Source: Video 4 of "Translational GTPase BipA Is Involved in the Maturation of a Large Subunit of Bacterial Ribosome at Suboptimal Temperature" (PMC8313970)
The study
The authors compare E. coli K12 BW25113 wild type with strains lacking bipA, lacking rluC (which encodes a 23S rRNA pseudouridine synthase), lacking both, or carrying bipA on a plasmid. They examine growth, motility, ribosomal particles and protein levels, mainly below the optimal temperature.

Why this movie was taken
Rings on soft agar can reflect growth as well as swimming, so cells were also viewed directly in liquid by inverted microscopy. This movie should show the double deletion strain ΔrluC/ΔbipA; the companion movies show wild type, ΔbipA and ΔbipA with plasmid-borne BipA. An overnight culture was diluted to OD600 = 0.1, with 100 µL per well. Single greyscale panel; no fluorescent marker is described. Frame interval, scale and temperature during filming are not given. The file has 146 frames, but only about 21 are distinct, so many repeat.

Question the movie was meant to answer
Do cells of this strain swim in liquid medium, or not?

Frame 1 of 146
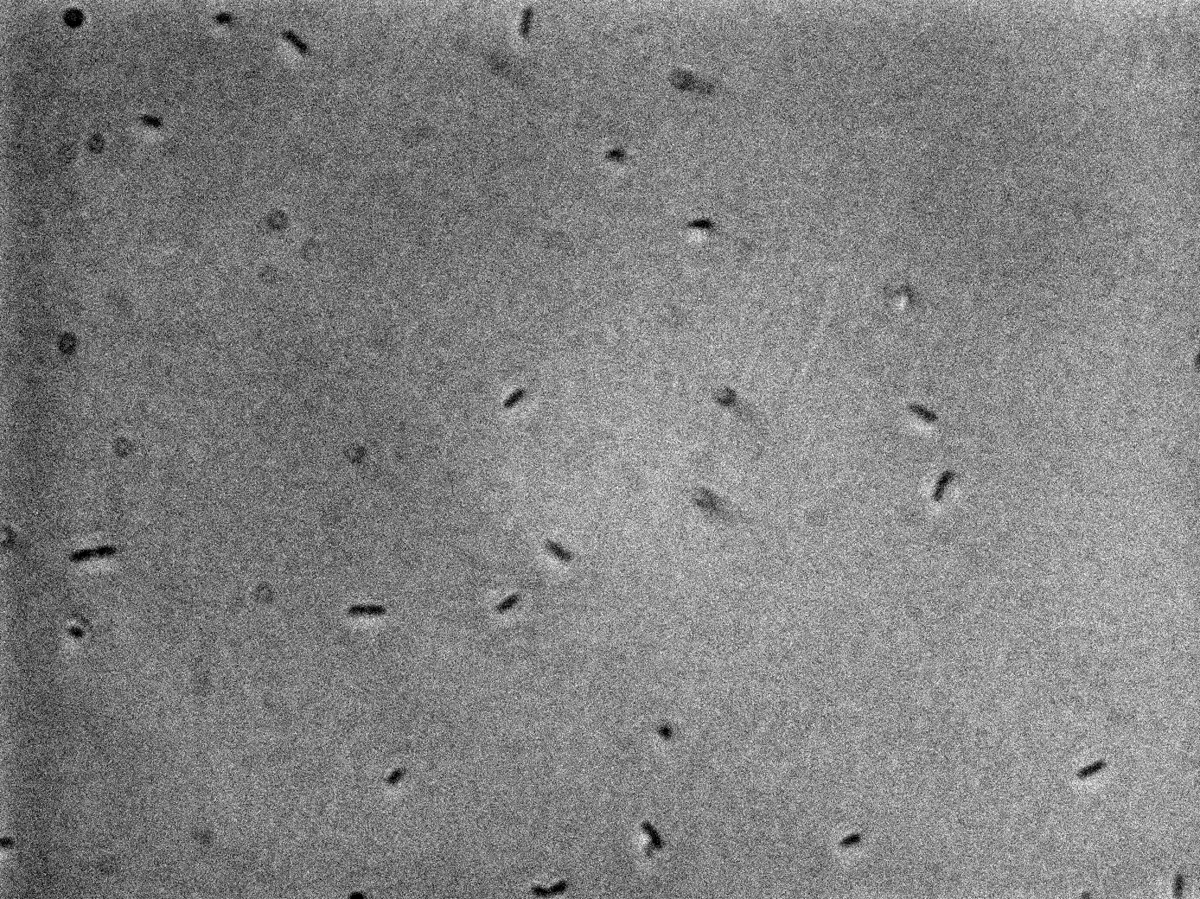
These are E. coli cells in liquid, probably the ΔrluC/ΔbipA double mutant, and the question is whether they can still build and run flagella. Each rod normally carries several helical filaments turned by proton-driven motors: counterclockwise rotation bundles them for a run, and clockwise rotation loosens the bundle for a tumble. Filaments are too thin to see here, so only displacement of the cell body can report their work. Swimming also depends on translation, because a flagellum needs dozens of proteins and thousands of flagellin copies. BipA is a ribosome-associated GTPase that helps large-subunit assembly in the cold, and in other work losing it slows spread through soft agar at both 37 and 20 °C [PMC10157491]. RluC modifies uridines in 23S rRNA; losing rluC might change how much the cell needs BipA.

The cells are dispersed, mostly as single short rods, with a few longer cells and two end-to-end pairs, one bent into a V at the lower edge, consistent with division or incomplete separation. Sharp rods share the focal plane, perhaps near the well floor; some compact dots may be rods seen end-on. The faint rings, the diffuse smears near the centre and upper edge, and the round dot in the upper-left corner are dirt in the optics, not cells, because they lie in the same places in the companion movies of other strains. One frame cannot separate swimming from drift or Brownian jiggling; independent, directed paths would.

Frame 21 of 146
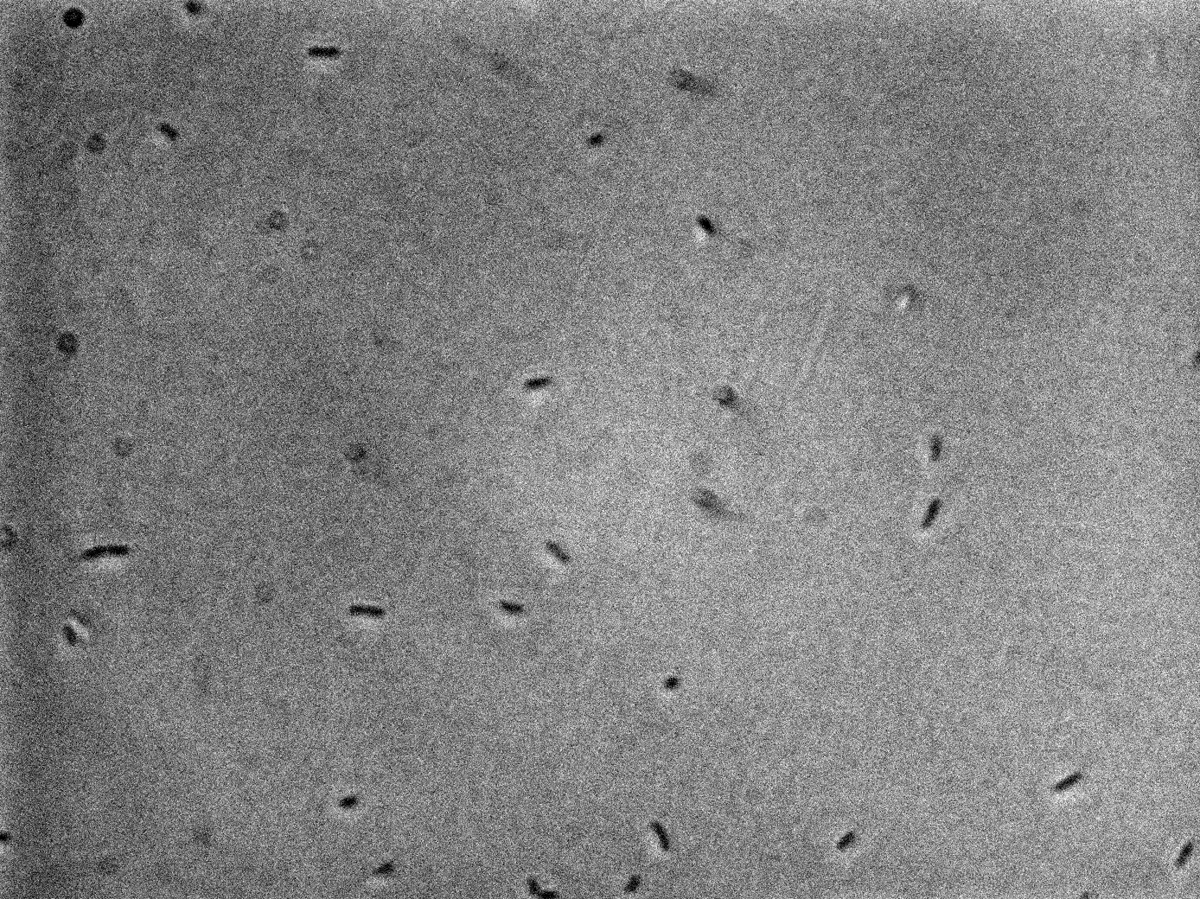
Many of these cells are probably swimming, so flagella appear to be working in at least part of this population. Single rods follow steady paths in different directions, up to about one and a half body lengths: one below centre travels upward while another to its lower left moves down and away. Two neighbours near the upper left move oppositely, and a short cell leaves a longer rod near the lower edge. Shared drift would carry them together, and Brownian motion should reverse more often, though this stretch is brief and its speed unknown. One rod left of centre advances roughly along its axis while its angle rocks, as expected if the body counter-rotates and wobbles against a flagellar bundle.

Others barely travel. Two rods stay put, and two pivot in place, perhaps held to the glass by a filament, or just diffusing.

The V-shaped pair at the lower edge folds from an open V to nearly a right angle, so its two halves hinge on each other, probably as daughters still joined at the division site.

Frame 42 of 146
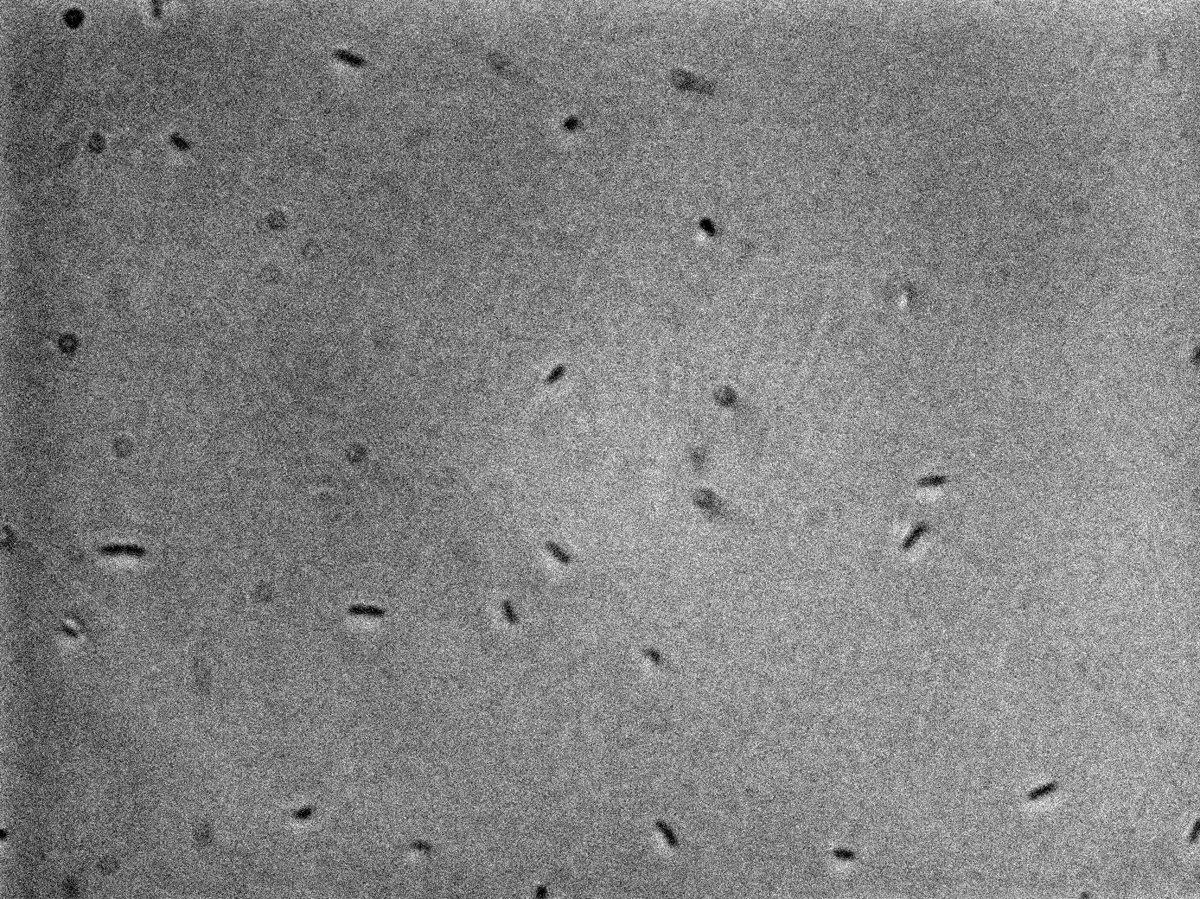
Many cells keep swimming, and the case against plain diffusion is stronger: over several successive images individual rods hold their own headings, which diffusion would scramble. Near the lower edge, two short cells move apart by over a body length each, one left and one right. The end-to-end pair also slides along its axis, so incomplete separation has probably not stopped propulsion.

The cell below centre slows partway through its upward run, then sets off again up and to the left. A pause followed by a new heading is what a tumble would produce, although the bundle itself is unseen.

The rod at lower right advances while its angle rocks by ten degrees or so about its heading, consistent with body wobble against a turning flagellar bundle. The upper rod of the right-hand pair is less tidy: it shifts steadily toward its neighbour but ends almost broadside to its path, perhaps strong wobble, a poorly formed bundle or local flow.

One rod left of lower centre turns about 50° almost in place, perhaps tethered or diffusing, while two others stay fixed, probably stuck to the glass. Without a time scale, swimming speed and any motor defect remain unknown.

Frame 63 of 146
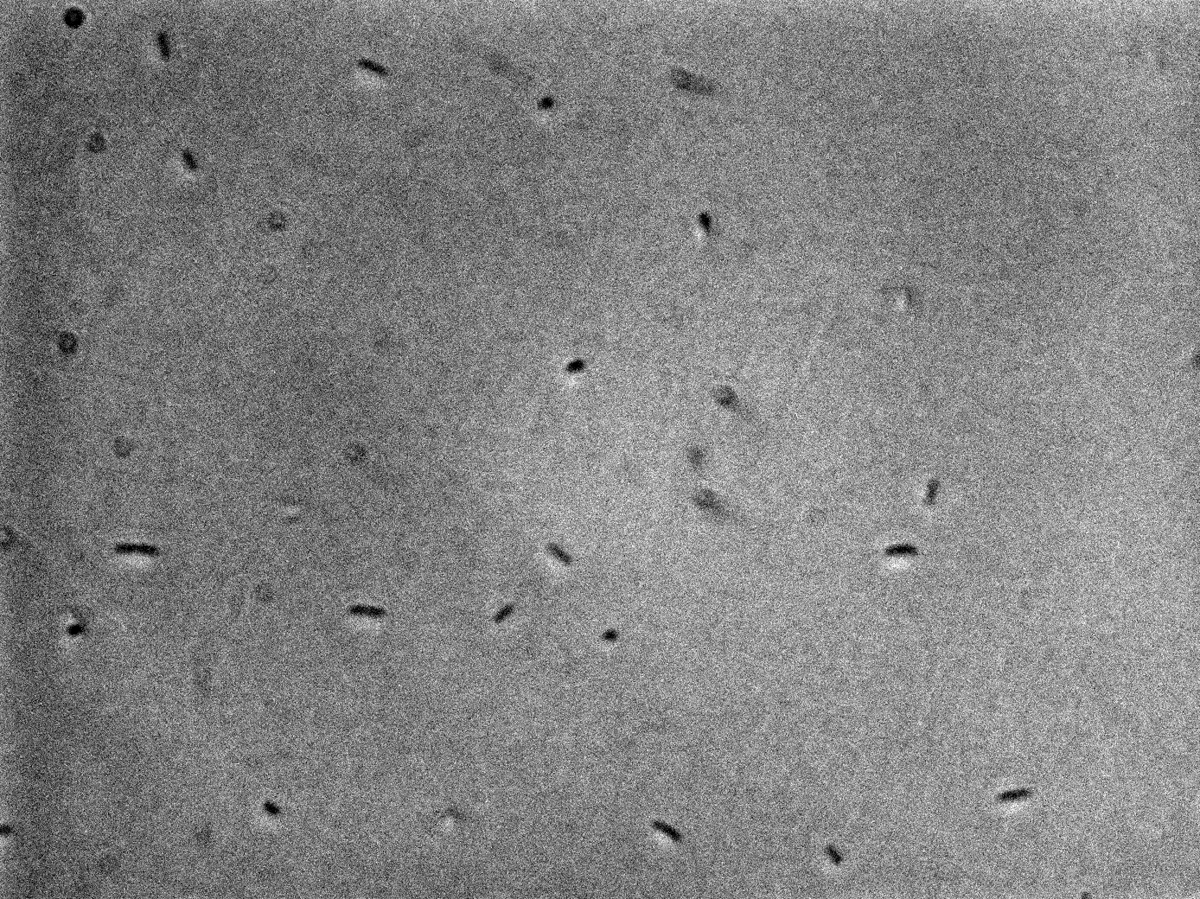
Propulsion persists in much of the population, with individual cells still keeping separate headings. The short cell below centre makes one of the longest runs, about one and a half body lengths up and to the left in similar steps, while near the upper edge one cell travels down and right as its neighbour goes up and left. Another near the lower edge covers as much ground up and right while fading, probably leaving the focal plane, so its path is three-dimensional.

The lower-left short cell, which had been running left, stalls late in this stretch and swings its axis by about 50°, as a cell does when motor reversal loosens the bundle in a tumble.

The upper rod of the right-hand pair has nearly stopped translating, yet turns from flat to end-on to upright. That also resembles a tumble, but a weakly propelled cell could turn this way too. The rod left of lower centre keeps rotating in one direction almost in place, without a reversal from image to image since the start, which favours a tethered, turning motor over diffusion without proving it. Two rods remain fixed.

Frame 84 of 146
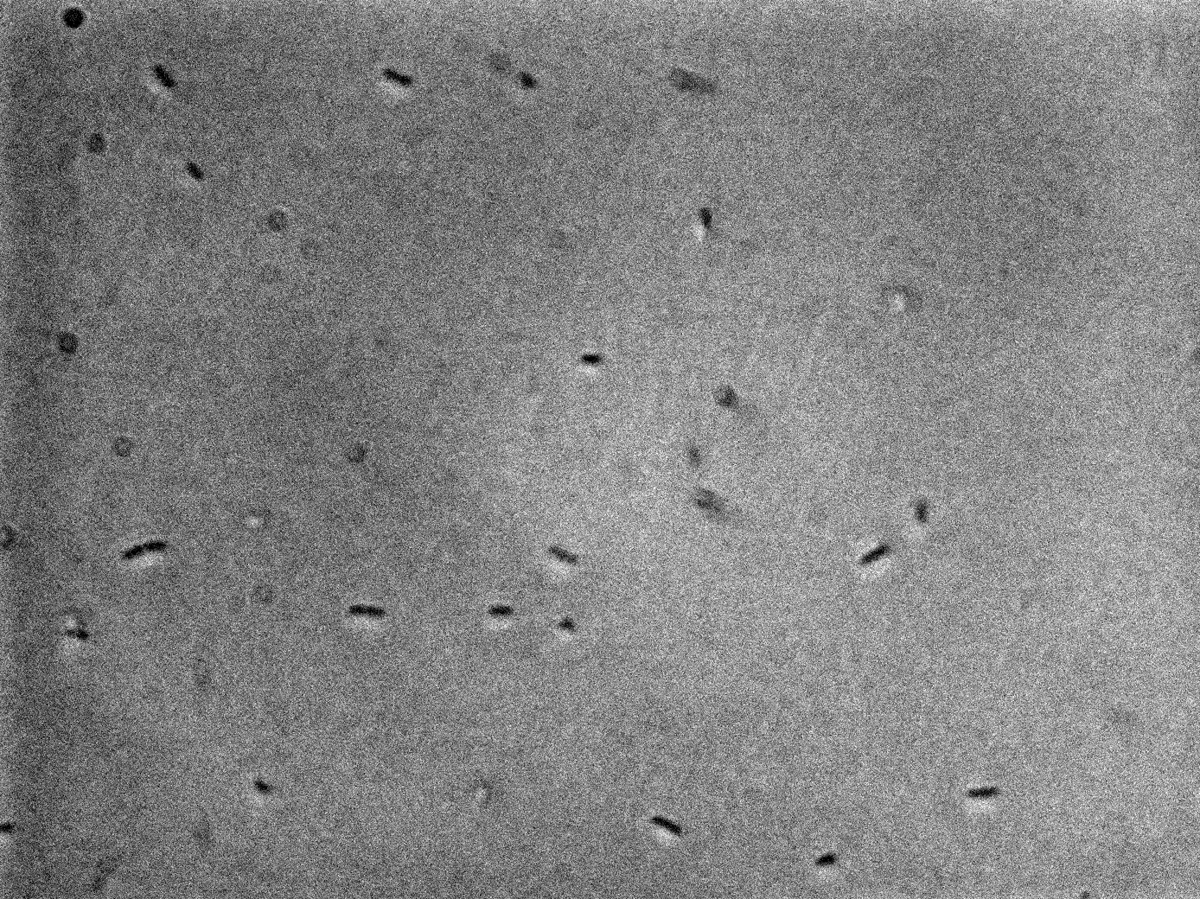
Swimming continues in much of the population, with several cells holding their courses in near-even steps. The short cell below centre covers well over a body length leftward, the rod at lower right about one, while two upper-edge neighbours travel in opposing directions, which uniform drift cannot explain. The lower-left short cell, stalled for several images, now leaves up and to the left, well off its earlier leftward course. Run, pause and a run on a new heading fit a tumble. The upper rod of the right-hand pair also pauses, then moves down and left, though more weakly. Its lower partner holds a leftward course while its axis swings out by about 50° and back, as a body wobbling against its bundle might; most other travelling rods stay close to their heading.

The end-to-end pair barely advances but bends at its middle, suggesting two daughters still joined at a flexible division site. The rod left of lower centre keeps turning one way in place, and a cell near the left edge blurs and sharpens while reorienting on one spot, both possibly tethered. Two rods stay stuck.

Two faint spots, left of centre and near the lower edge, travel steadily, so these are probably cells swimming outside the focal plane.

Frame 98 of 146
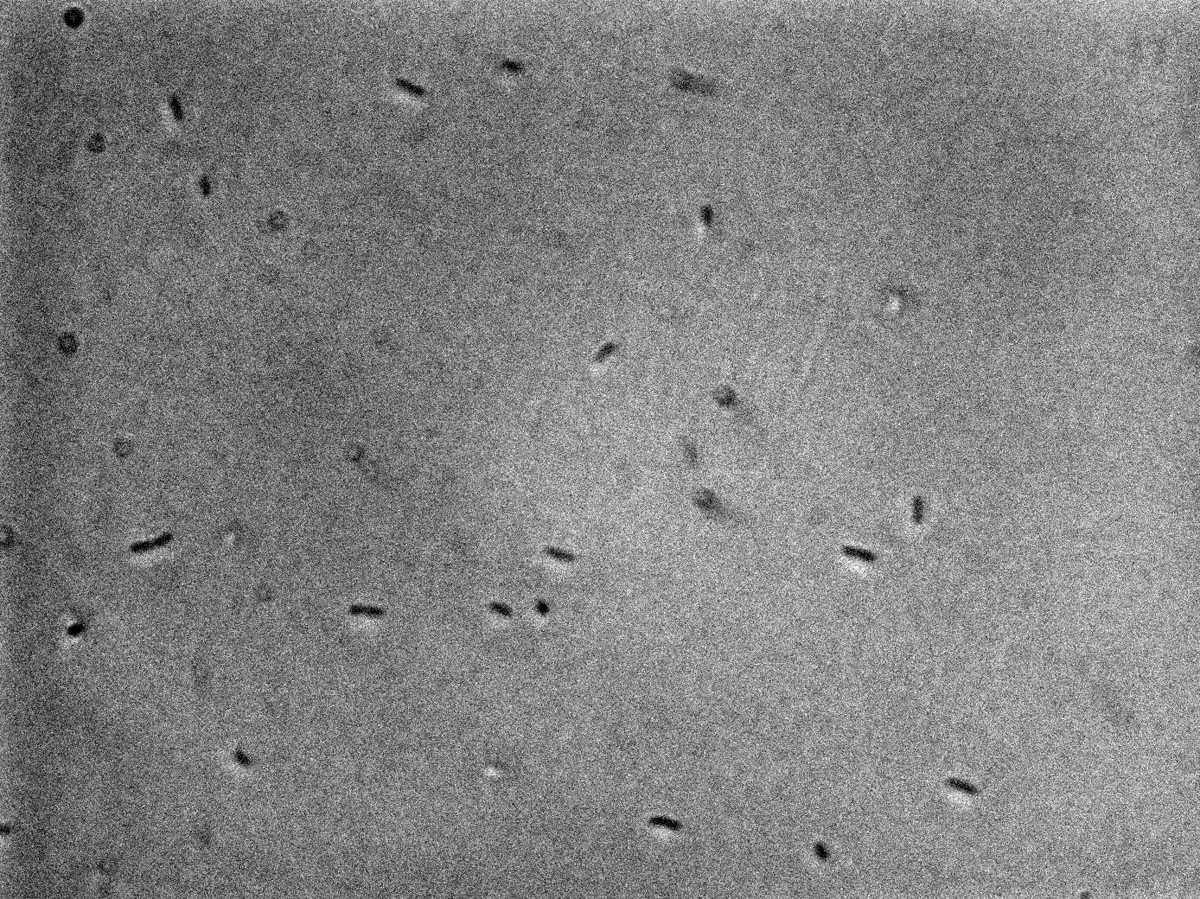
Self-propulsion remains the best explanation for part of this population, because the fastest cells hold a heading through successive, similar steps. The short cell below centre keeps going up and left, toward the rod turning in place, while cells at lower left and upper left each cover about a body length or more in opposite directions. Uniform drift cannot do this, though local flow remains possible.

The travelling rods mostly point where they go, as a bundle pushing along the long axis predicts. The upper-left rod stays within about ten degrees of its path and the lower-right rod within about twenty. The lower right-hand rod tilts by 15–35° to one side of its course and then the other, probably wobble about the bundle axis that the images sample too sparsely to follow. The short cell is seen nearly end-on, so its axis cannot be read.

The end-to-end pair shifts slightly and its bend reverses, supporting a flexible joint. Two rods remain stuck.

The upper rod of the right-hand pair has stalled again, so my run-after-tumble reading of it is weaker; slow, intermittent propulsion or diffusion fits equally well.

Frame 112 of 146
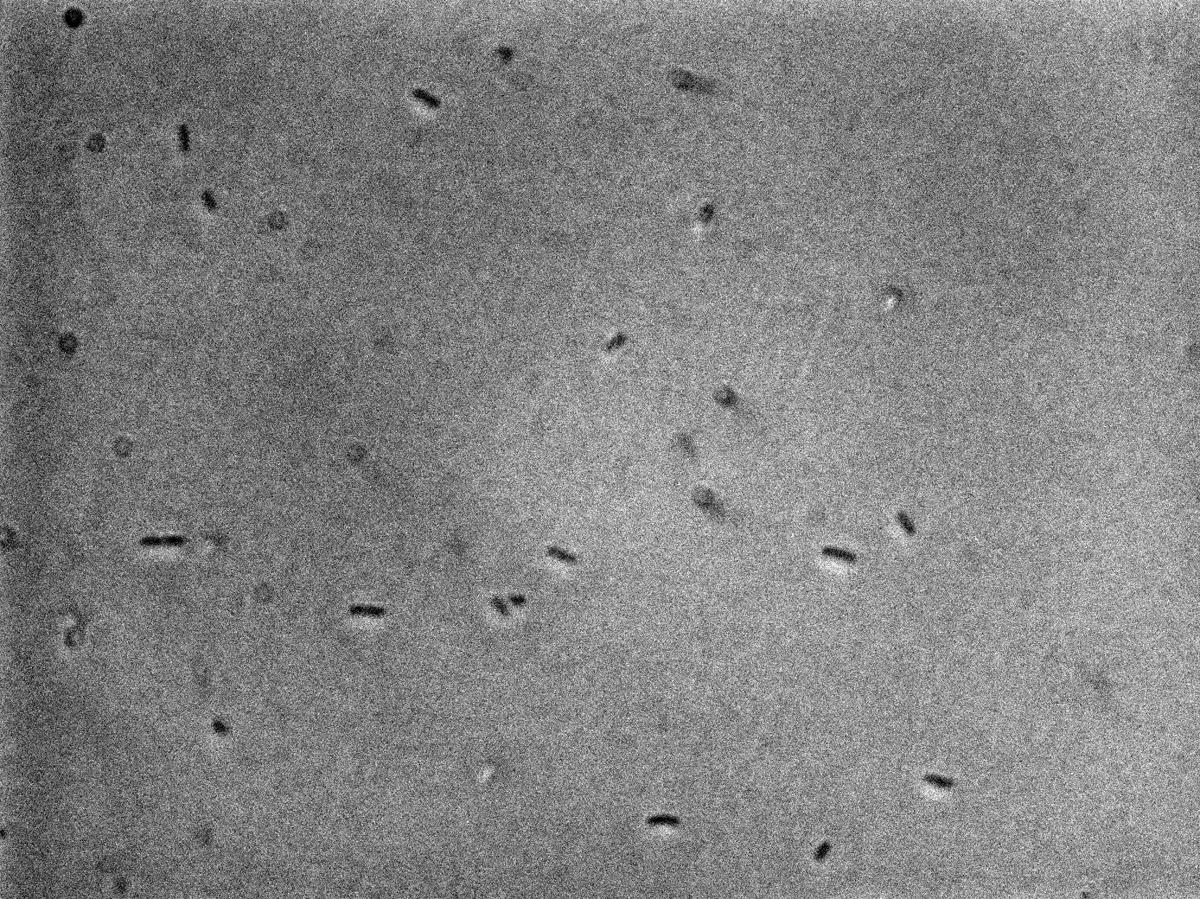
Propulsion continues, and the steadiest cells still travel along their long axes, as a working bundle would drive them. The upper-left rod moves down about one body length in near-even steps; the longer rod near the upper edge heads down and right, and the lower-right rod leftward. The short lower-left cell goes furthest, more than a body length up and left. The upper rod of the right-hand pair, stalled before, edges down and left again by about half a body length. These separate headings still argue against uniform drift.

The short cell below centre has nearly reached the rod turning in place. It probably met that rod by chance, since nothing shows attraction or attachment. The end-to-end pair straightens while sliding right, so its joint is still flexible. A short cell near the lower edge turns from tilted through end-on to the opposite tilt without moving away; tethering or rotational diffusion could explain this. Two rods remain stuck.

The left-edge cell blurs again without leaving its spot. It blurred and sharpened in the same place before, so it is probably tilting or bobbing on a tether rather than swimming off.

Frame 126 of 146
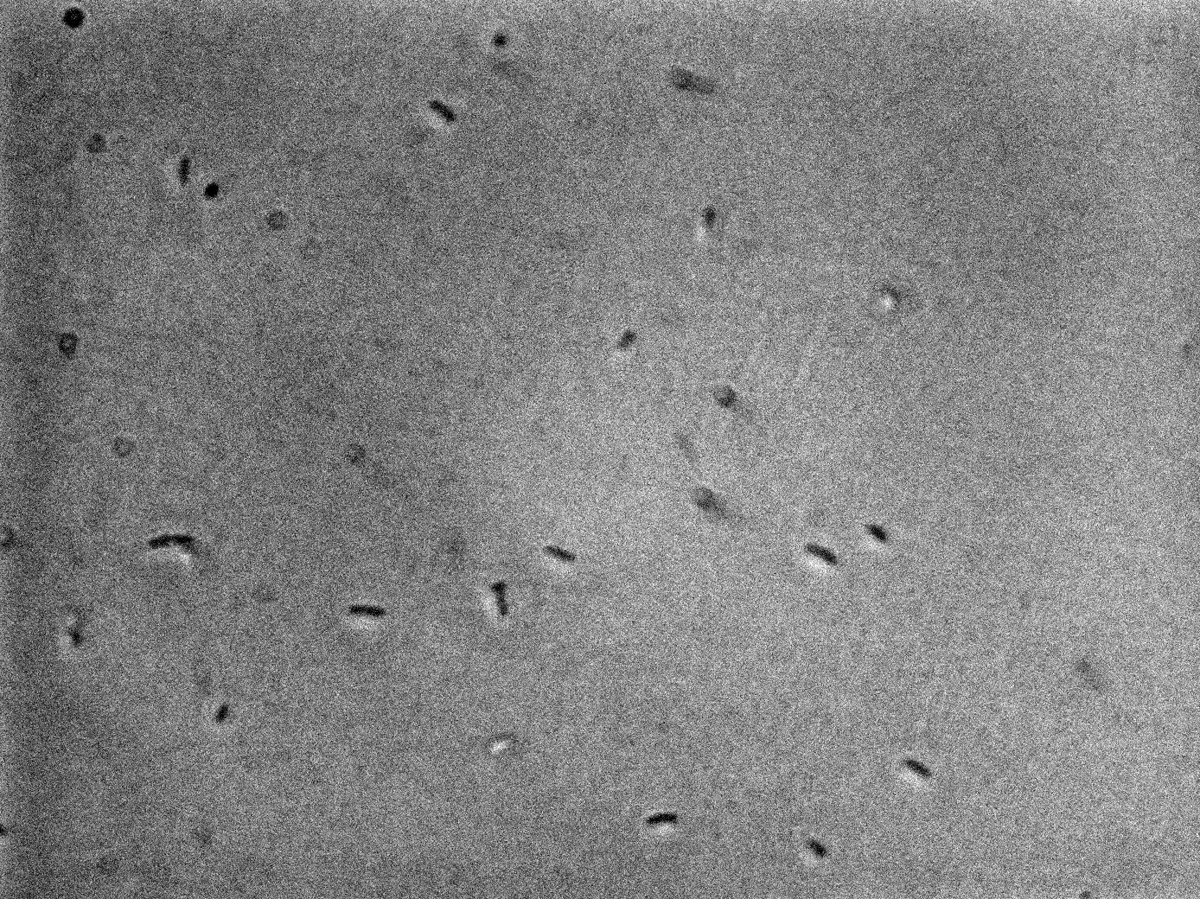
Propulsion continues in part of the population, unevenly from cell to cell. The upper-left rod still runs down along its axis by about a body length in near-even steps, while the lower-right rod goes up and left and the upper-edge rod down and right. The short cell just ahead of the upper-left rod, which had also been heading down, stops, swings its axis by about 70° and begins to back up. A stop with abrupt reorientation fits a tumble, or a reversal by motors changing direction. The upper rod of the right-hand pair moves left about a body length as its axis swings, fitting intermittent thrust, though local flow could help. The short lower-left cell, fastest before, has slowed and turned more directly upward, perhaps between runs.

The short cell below centre now overlaps one end of the turning rod, which has swung upright. They may touch or simply pass at different depths; adhesion is not shown. The end-to-end pair edges right and looks bent again, but a faint, defocused cell has just reached its leading end and may exaggerate the bend. The short cell near the lower edge reorients almost in place. Two rods remain stuck.

The left-edge cell sharpens again on the same spot, as a tethered or bobbing cell would.

